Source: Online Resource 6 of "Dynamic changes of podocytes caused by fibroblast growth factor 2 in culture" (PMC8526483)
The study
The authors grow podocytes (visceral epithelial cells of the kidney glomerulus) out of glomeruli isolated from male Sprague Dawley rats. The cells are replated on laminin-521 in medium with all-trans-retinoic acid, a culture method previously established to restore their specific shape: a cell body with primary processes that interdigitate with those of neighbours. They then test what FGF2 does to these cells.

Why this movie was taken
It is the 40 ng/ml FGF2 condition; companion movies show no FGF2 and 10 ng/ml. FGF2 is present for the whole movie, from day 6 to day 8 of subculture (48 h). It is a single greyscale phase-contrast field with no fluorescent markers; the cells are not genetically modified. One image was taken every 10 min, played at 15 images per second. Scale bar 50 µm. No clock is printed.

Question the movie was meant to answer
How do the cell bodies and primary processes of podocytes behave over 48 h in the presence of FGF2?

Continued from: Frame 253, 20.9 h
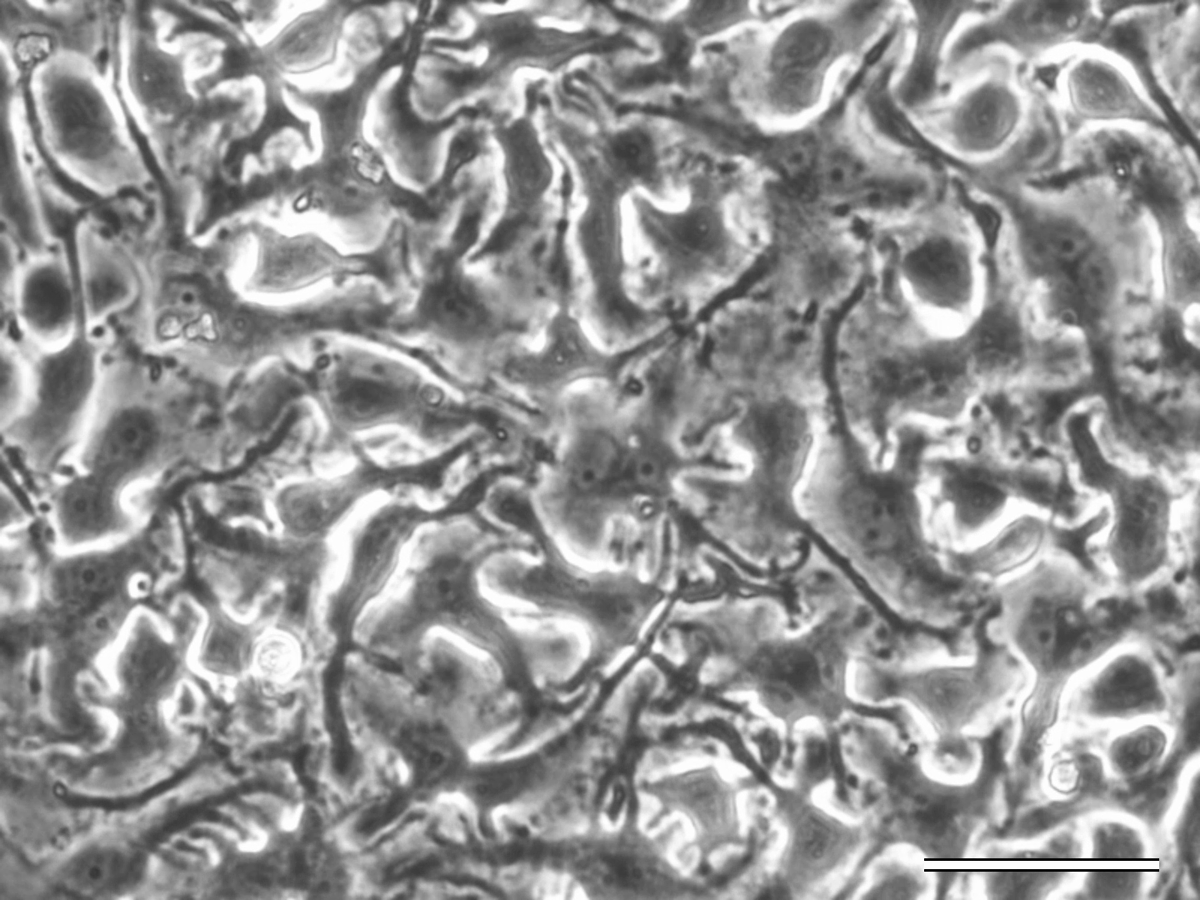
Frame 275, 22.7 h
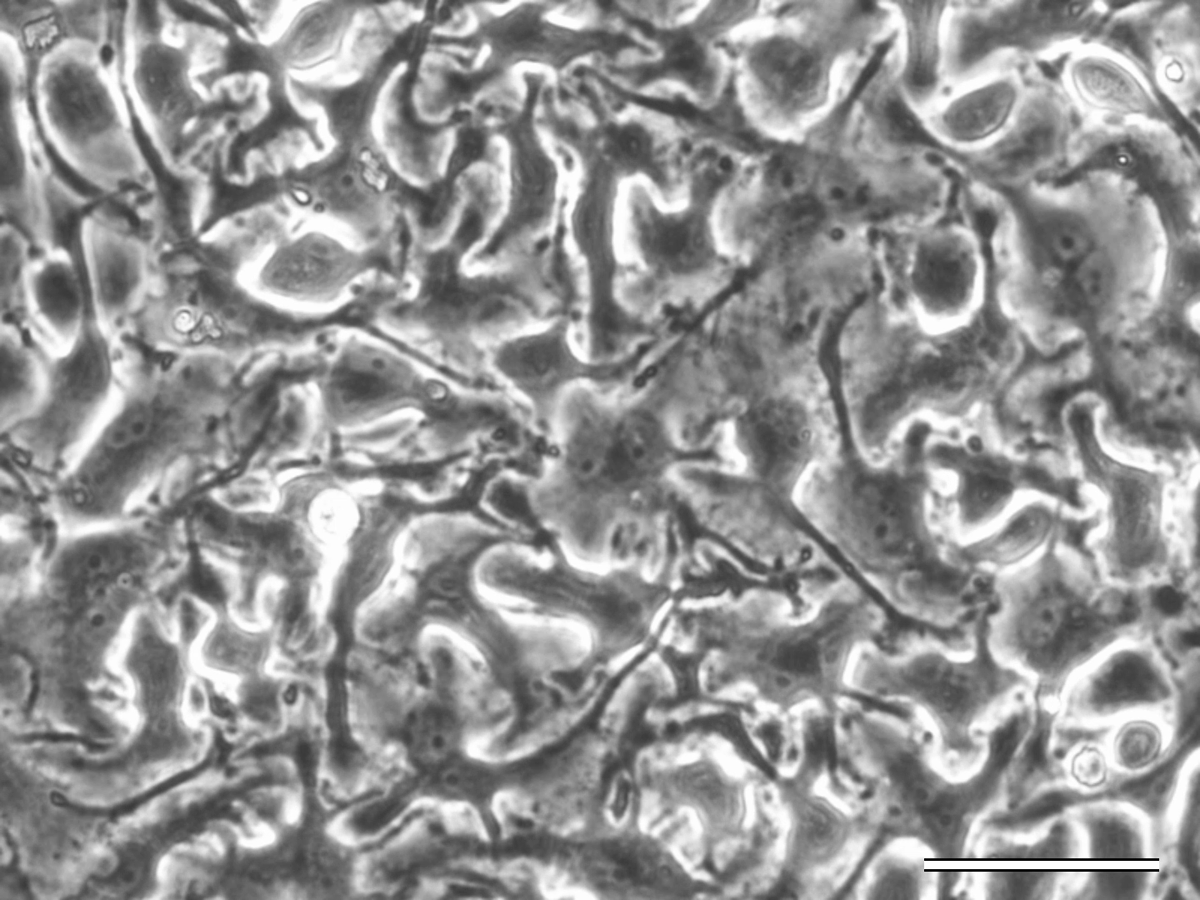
The podocytes continue to trade branched outlines for smoother ones in places, while most primary processes stay put. Toward the right, one cell loses its star-like side branch and keeps a smooth body with a blunt upper arm. At the upper left, a cell draws in its short tail to become a steep-sided, lens-shaped body, and at the upper right a rounded body stretches into a similar lens. Contraction into the body and tension along one axis could produce these different outcomes. The cell at the left closes its inner notch and softens its lower margin, while the nearby dark process thins in its middle, so the reshaping seen earlier was again temporary.

The bright sphere travels about 30 µm, first reaching and then following the edge of a primary process, and slows by 22.3 h. It is probably a loosely attached cell guided by that ridge, though passive drift remains possible. At the lower right, the compact cell regains its rings, so its earlier loss of them reflected a reversible change in thickness or height.

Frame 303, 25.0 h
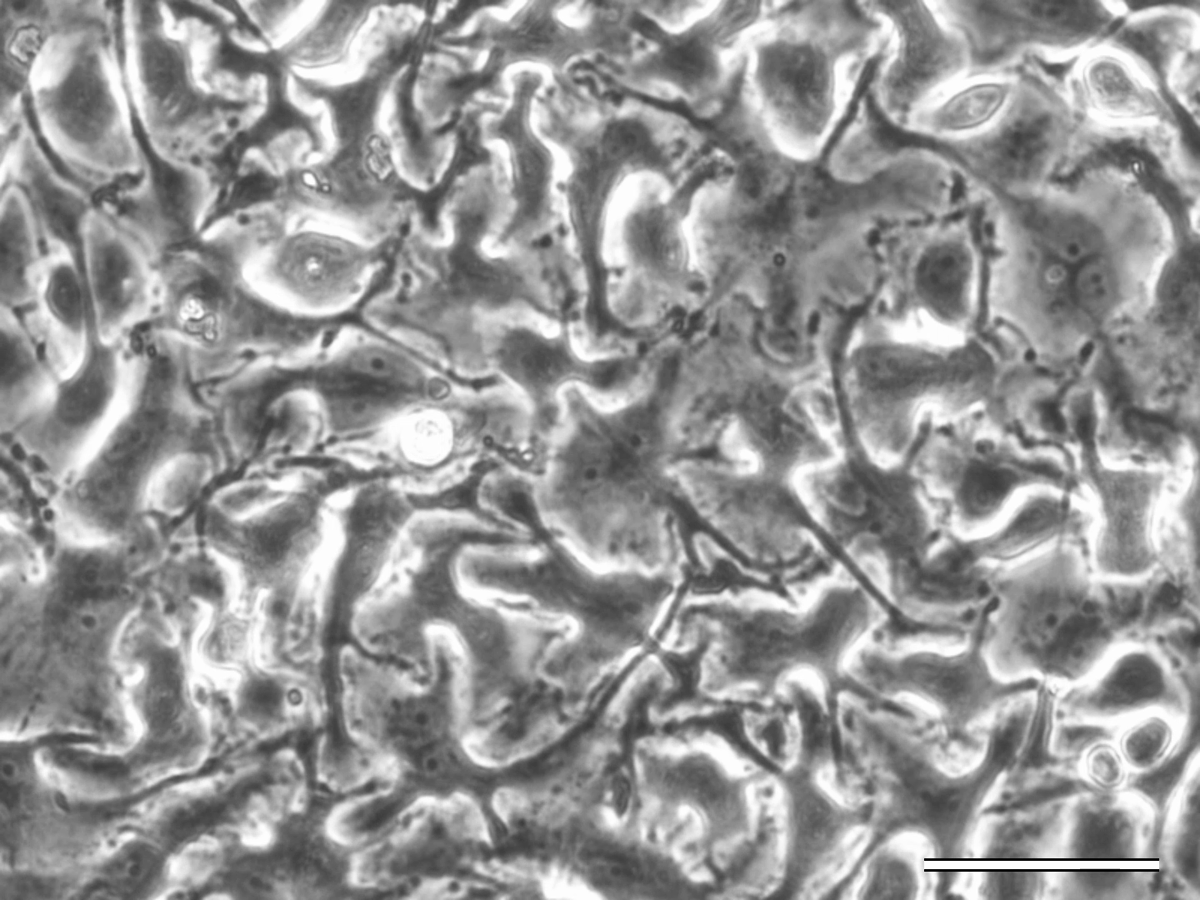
The podocytes remake primary processes from both ends: some cytoplasm gathers into taller structures while other shafts thin out. Above the centre, a notched cell fills its notch and becomes a smooth, steep-sided oval, and the broad vertical process beside it narrows to a slender, curved strand. The oblique process nearby, which had recovered, breaks into scattered dark remnants mainly after 24.2 h, so it is unstable over hours. Right of centre, mottled, flat cytoplasm condenses into a compact, elongated body, while at the top a rounded cell tapers into a wedge. Local contraction and uneven adhesion to laminin could drive all of these.

The long vertical process at the lower left restores a side branch about 18 µm long. The branch was continuous earlier, is only a row of fragments at 22.7 h, and is whole again by about 24 h along the same route, so a thin strand probably survived to be refilled. The comb at the lower left, one of the last tight folds, is gone by 25.0 h, and total process length is about 45% below the start.

The bright sphere leaves its ridge after 23.1 h, moves about 30 µm in under an hour, then partly reverses. That weakens my suggestion of guidance and favours a loose cell drifting.

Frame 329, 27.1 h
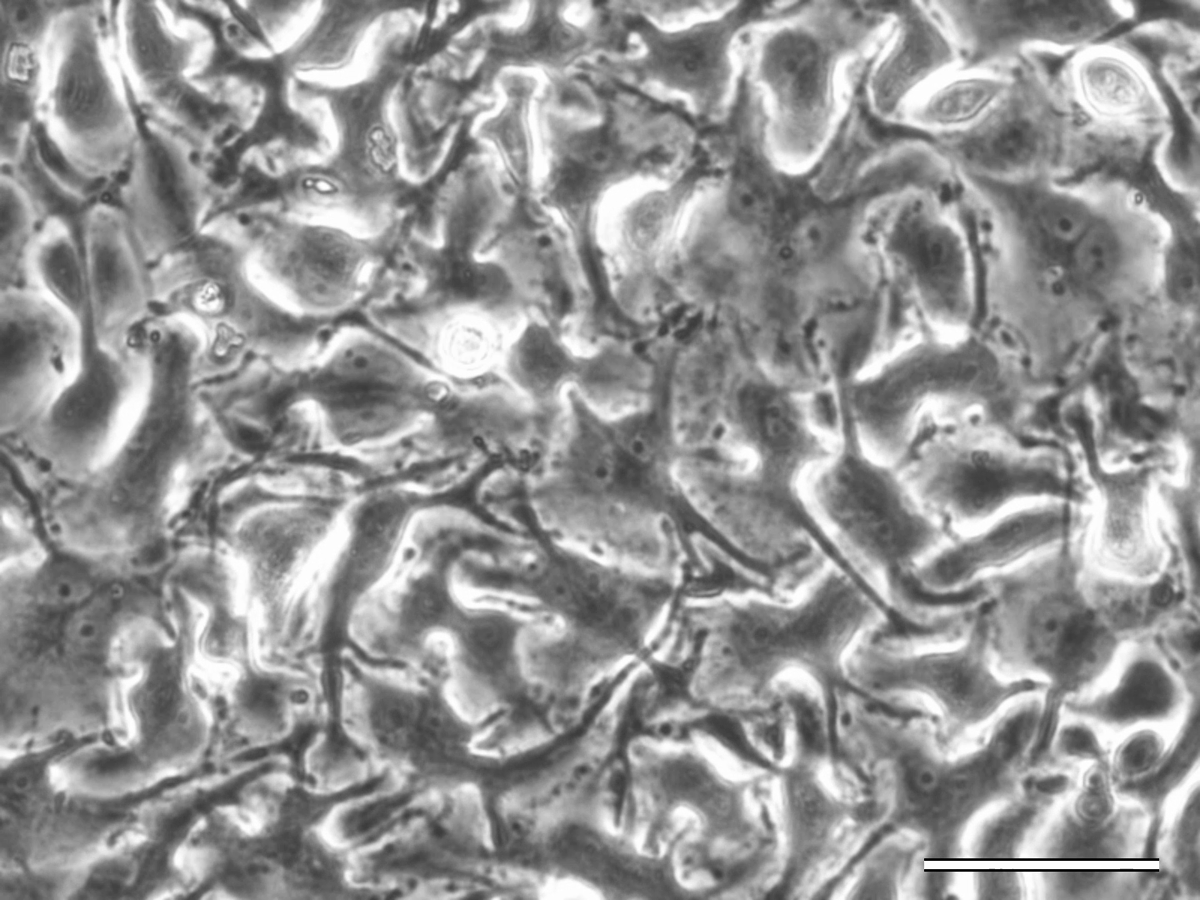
Several podocytes gather spread cytoplasm into steep-sided bodies while neighbours flatten, so tension and adhesion still seem to be adjusted cell by cell. Right of centre, the mottled body beneath a long process becomes a smooth, sharply edged block by about 26.1 h, and the oval cell above it lengthens downward. At the far right, the waisted cell brightens, probably by thickening. Above the centre, the cell that had filled its notch contracts into a compact, ringed dome, mainly after 26.4 h, leaving flatter cytoplasm below; its smooth oval shape was short-lived. Left of the long vertical process, a folded cell opens into a fan with fine striations, possibly actin bundles under tension. The comb below the centre loses part of its lower border, showing that even this durable fold can be rebuilt.

The bright sphere crosses the oblique process between 25.7 and 26.4 h, then pauses. The process stays intact, supporting a loose cell lying above the layer. I see no division.

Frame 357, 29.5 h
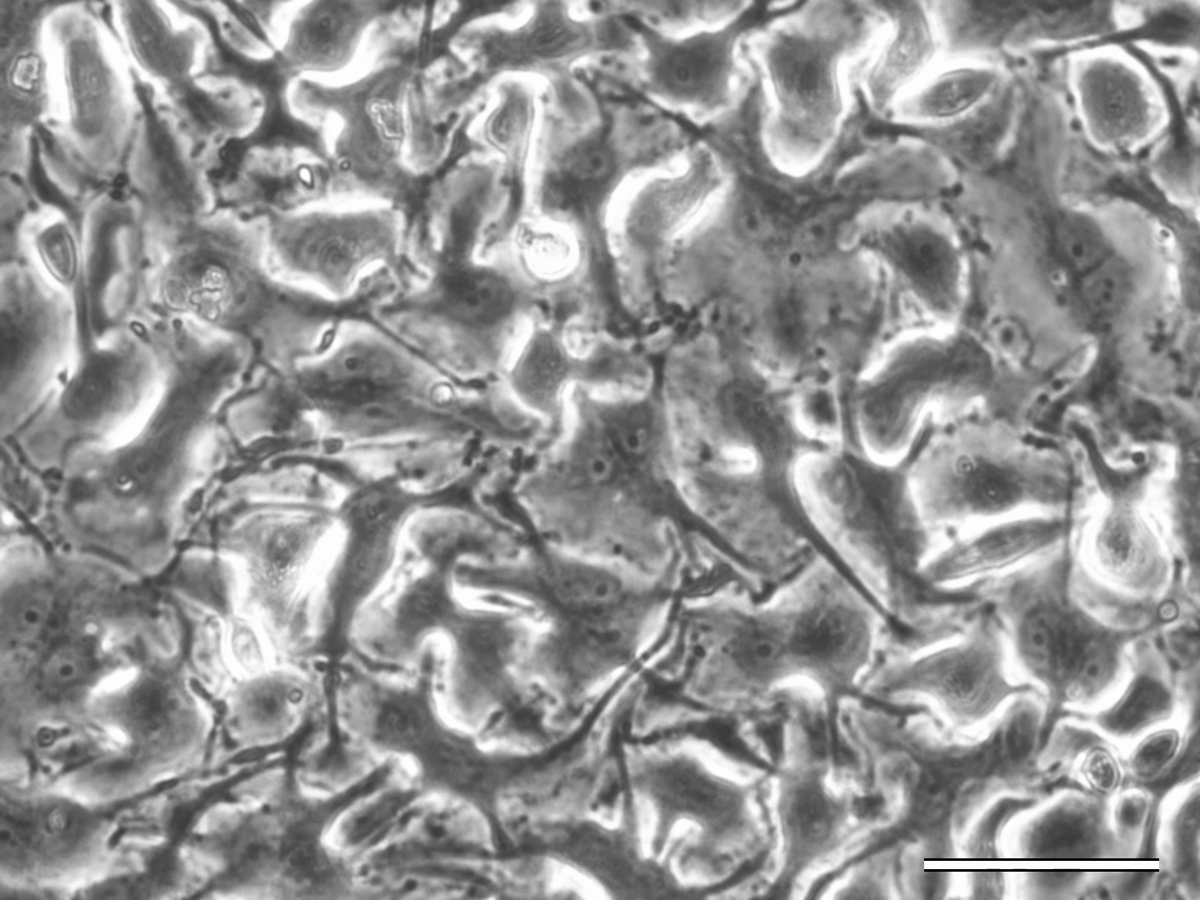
The podocytes keep exchanging rounded, flat and elongated shapes. Above the centre, the ringed dome draws out into a curved body by about 27.9 h, so its contraction was brief. At the upper right, a domed cell loses its rings and much of its bright rim, mainly between 27.6 and 29 h, and settles into a lower oval. Falling cortical tension and renewed adhesion to laminin could explain both. At the lower left, a deeply folded cell opens into smoother cytoplasm.

Two primary processes right of centre shorten or break up. The upright shaft above the block-shaped cell loses its upper end gradually, but its lower 15 µm or so stays dark and sharp. The one bordering its upper neighbour is still whole at about 28.1 h and reduced to beads by 28.8 h, so loss can be gradual or abrupt. The block-shaped cell narrows, and a bright gap separates it from the long process at its lower left, which runs into its left neighbour's cytoplasm and persists. Total process length barely changes now, so the loss of short branches has largely run its course while reshaping goes on.

The bright sphere moves about 19 µm between 27.6 and 28.0 h, then stays beside a steep cell edge, perhaps caught there. I see no division.

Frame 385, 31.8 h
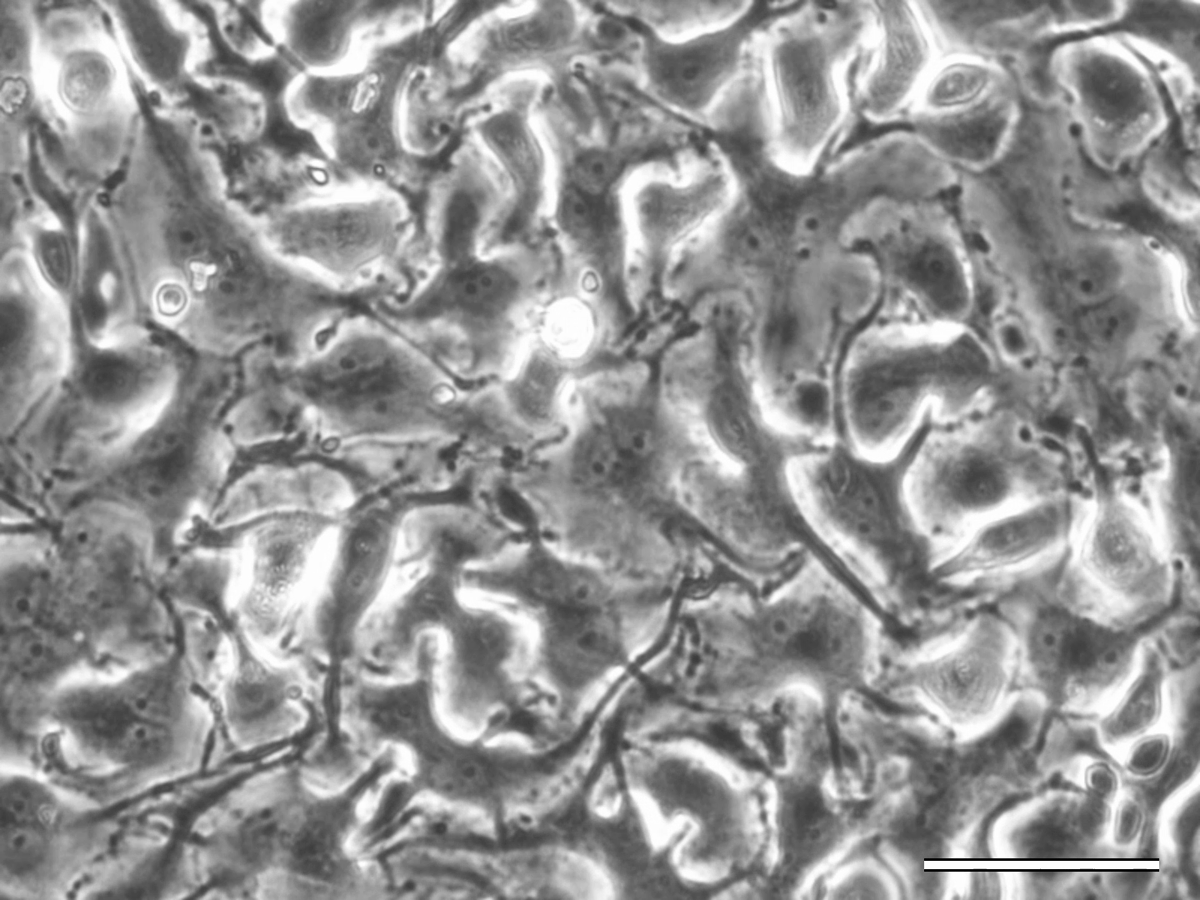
The podocytes rebuild the part of a primary process that had been lost. From about 30.2 h the upright shaft above the block-shaped cell lengthens upward from its surviving lower part and is a dark strand nearly 30 µm long by 31.8 h. It follows its earlier route, so either the tip regrew along remaining contacts or a strand too thin to see was refilled. The block-shaped cell now carries two upward arms. The long process at its lower left persists and is now clearly continuous with the left neighbour, whose body darkens and sharpens.

Above the centre, the curved cell becomes notched and angular, while its left neighbour's narrow neck fills with cytoplasm from about 30.6 h. At the upper left, a long, steep-sided cell flattens at its edges, leaving a compact dome that may be the nuclear region. These changes fit local shifts in tension and adhesion, with no clear link of any one of them to FGF2.

The bright sphere drifts slowly and keeps a diameter near 12 µm. By 31.8 h a vesicle-like body lies beside it; shedding by a dying cell is possible, but the vesicle's origin is uncertain.

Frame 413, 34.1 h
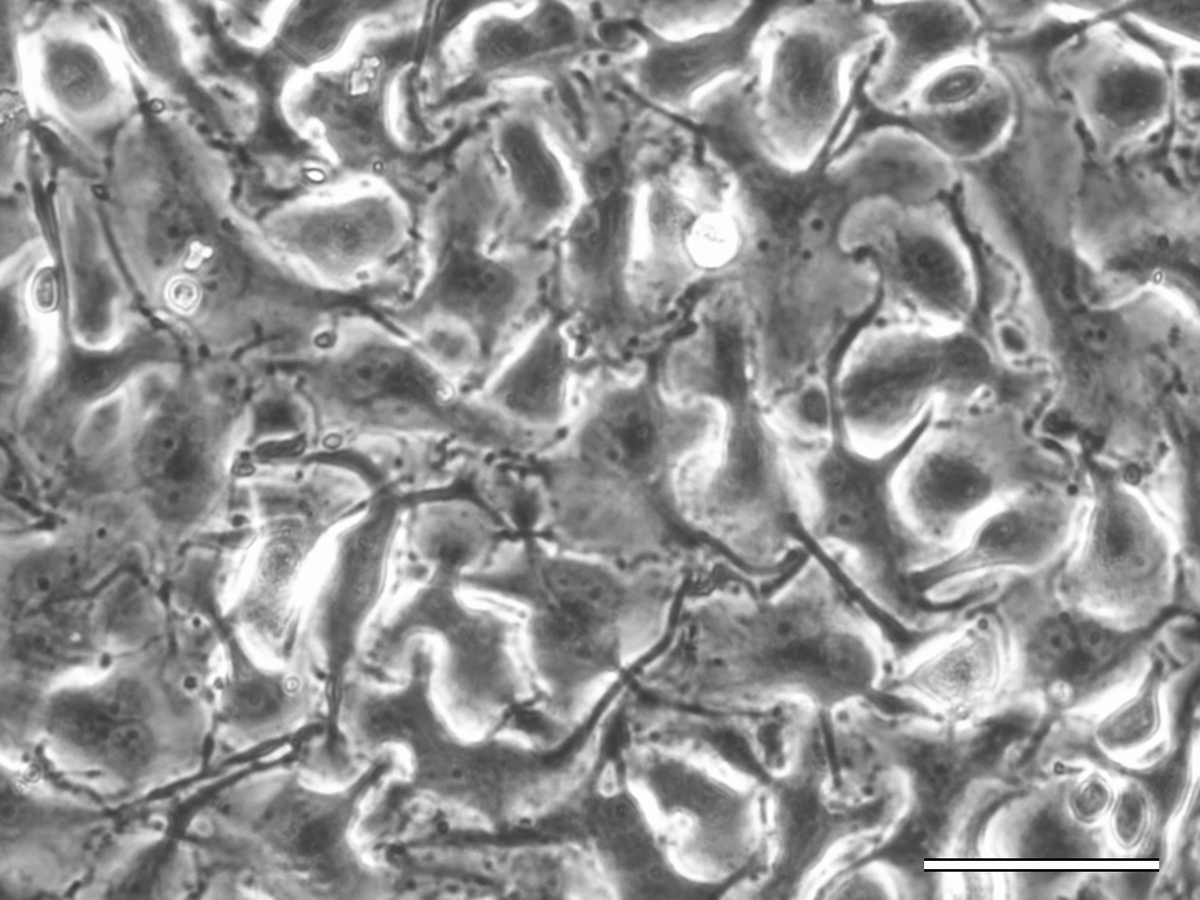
The podocytes again trade steep, narrow shapes for flat ones, and some reverse what they had just done. Above the centre, the notched cell loses the bright rim on its right and upper sides from about 32.5 h and spreads thinner there, while its left side stays steep; the curved cell to its left withdraws its lower part into a compact oval. Below that, the narrow neck broadens by 32.9 h into a sharp-cornered wedge, as expected of cortex pulled taut between a few adhesions. The flattened cell at the upper left is a steep-sided oval again, so its spreading was brief. To the right, a spindle-shaped body gathers into a bulb with a tapered process, while the block-shaped cell's left margin flattens. The long process beside it, which belongs to its left neighbour, persists. Tension and adhesion probably change separately in each cell.

The bright sphere travels about 35 µm, lingering around the notched cell and doubling back after 33.7 h, and it keeps its size, so nothing here shows that it is dying. I see no division.

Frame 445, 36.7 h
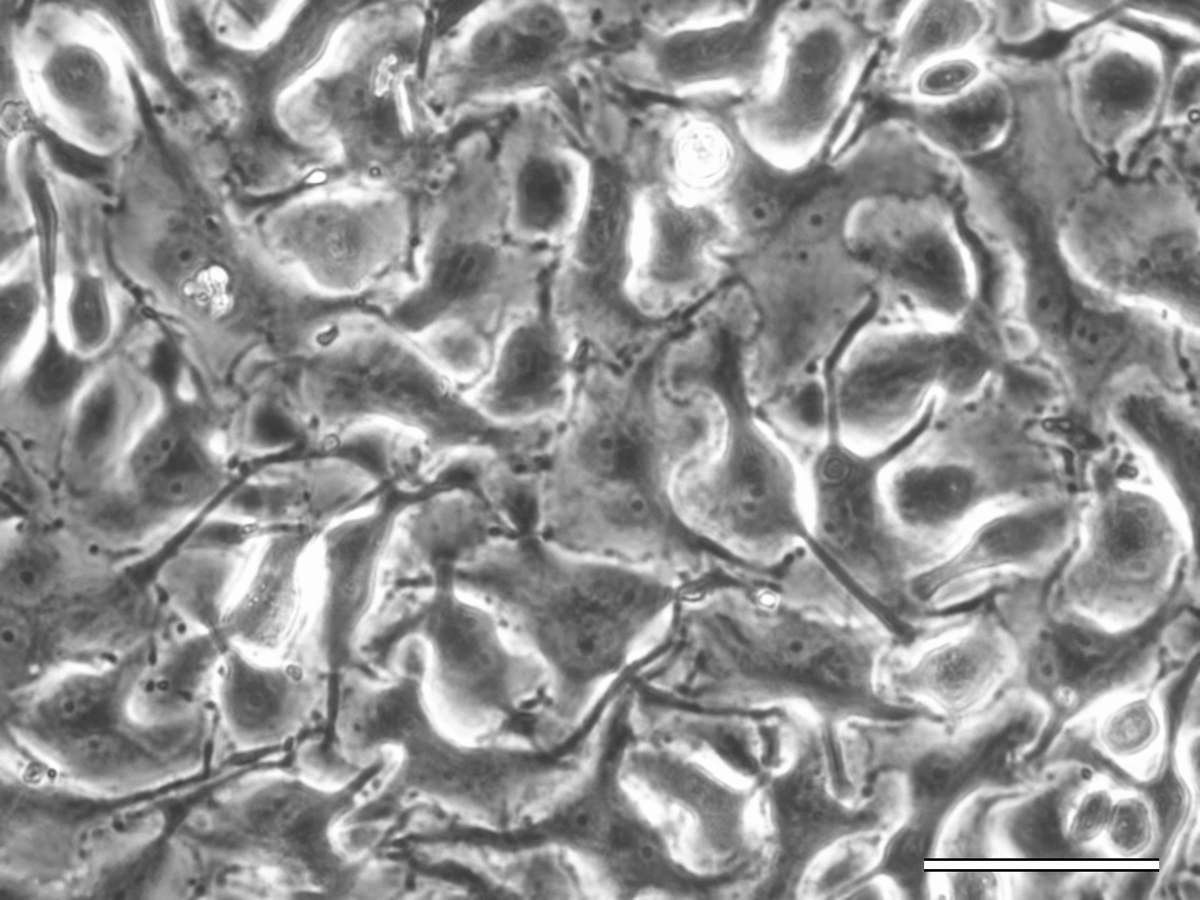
The podocytes are adding primary processes while gathering their bodies into compact shapes. At the left, beside the striated cell, an oblique process about 40 µm long emerges from about 35.4 h and is dark and continuous by 36.7 h. It becomes visible along much of its length quite quickly, so existing thin cytoplasm probably condensed around a cytoskeletal core, although rapid extension is possible. Near the centre, the sharp-cornered wedge rounds up and, from about 35.8 h, a short stalk develops at its top, restoring a body-and-process shape.

Above it, the retracted oval becomes a compact block, and the notched cell regains steep sides all round, so its one-sided thinning was brief. Right of centre, the left neighbour of the two-armed, block-shaped cell narrows toward its upper end, curls out a hooked lobe and tapers below into the long process, which is among the most durable here.

The bright sphere lifts clear of the notched cell, mostly after 36.3 h, leaving it intact. I see no division.

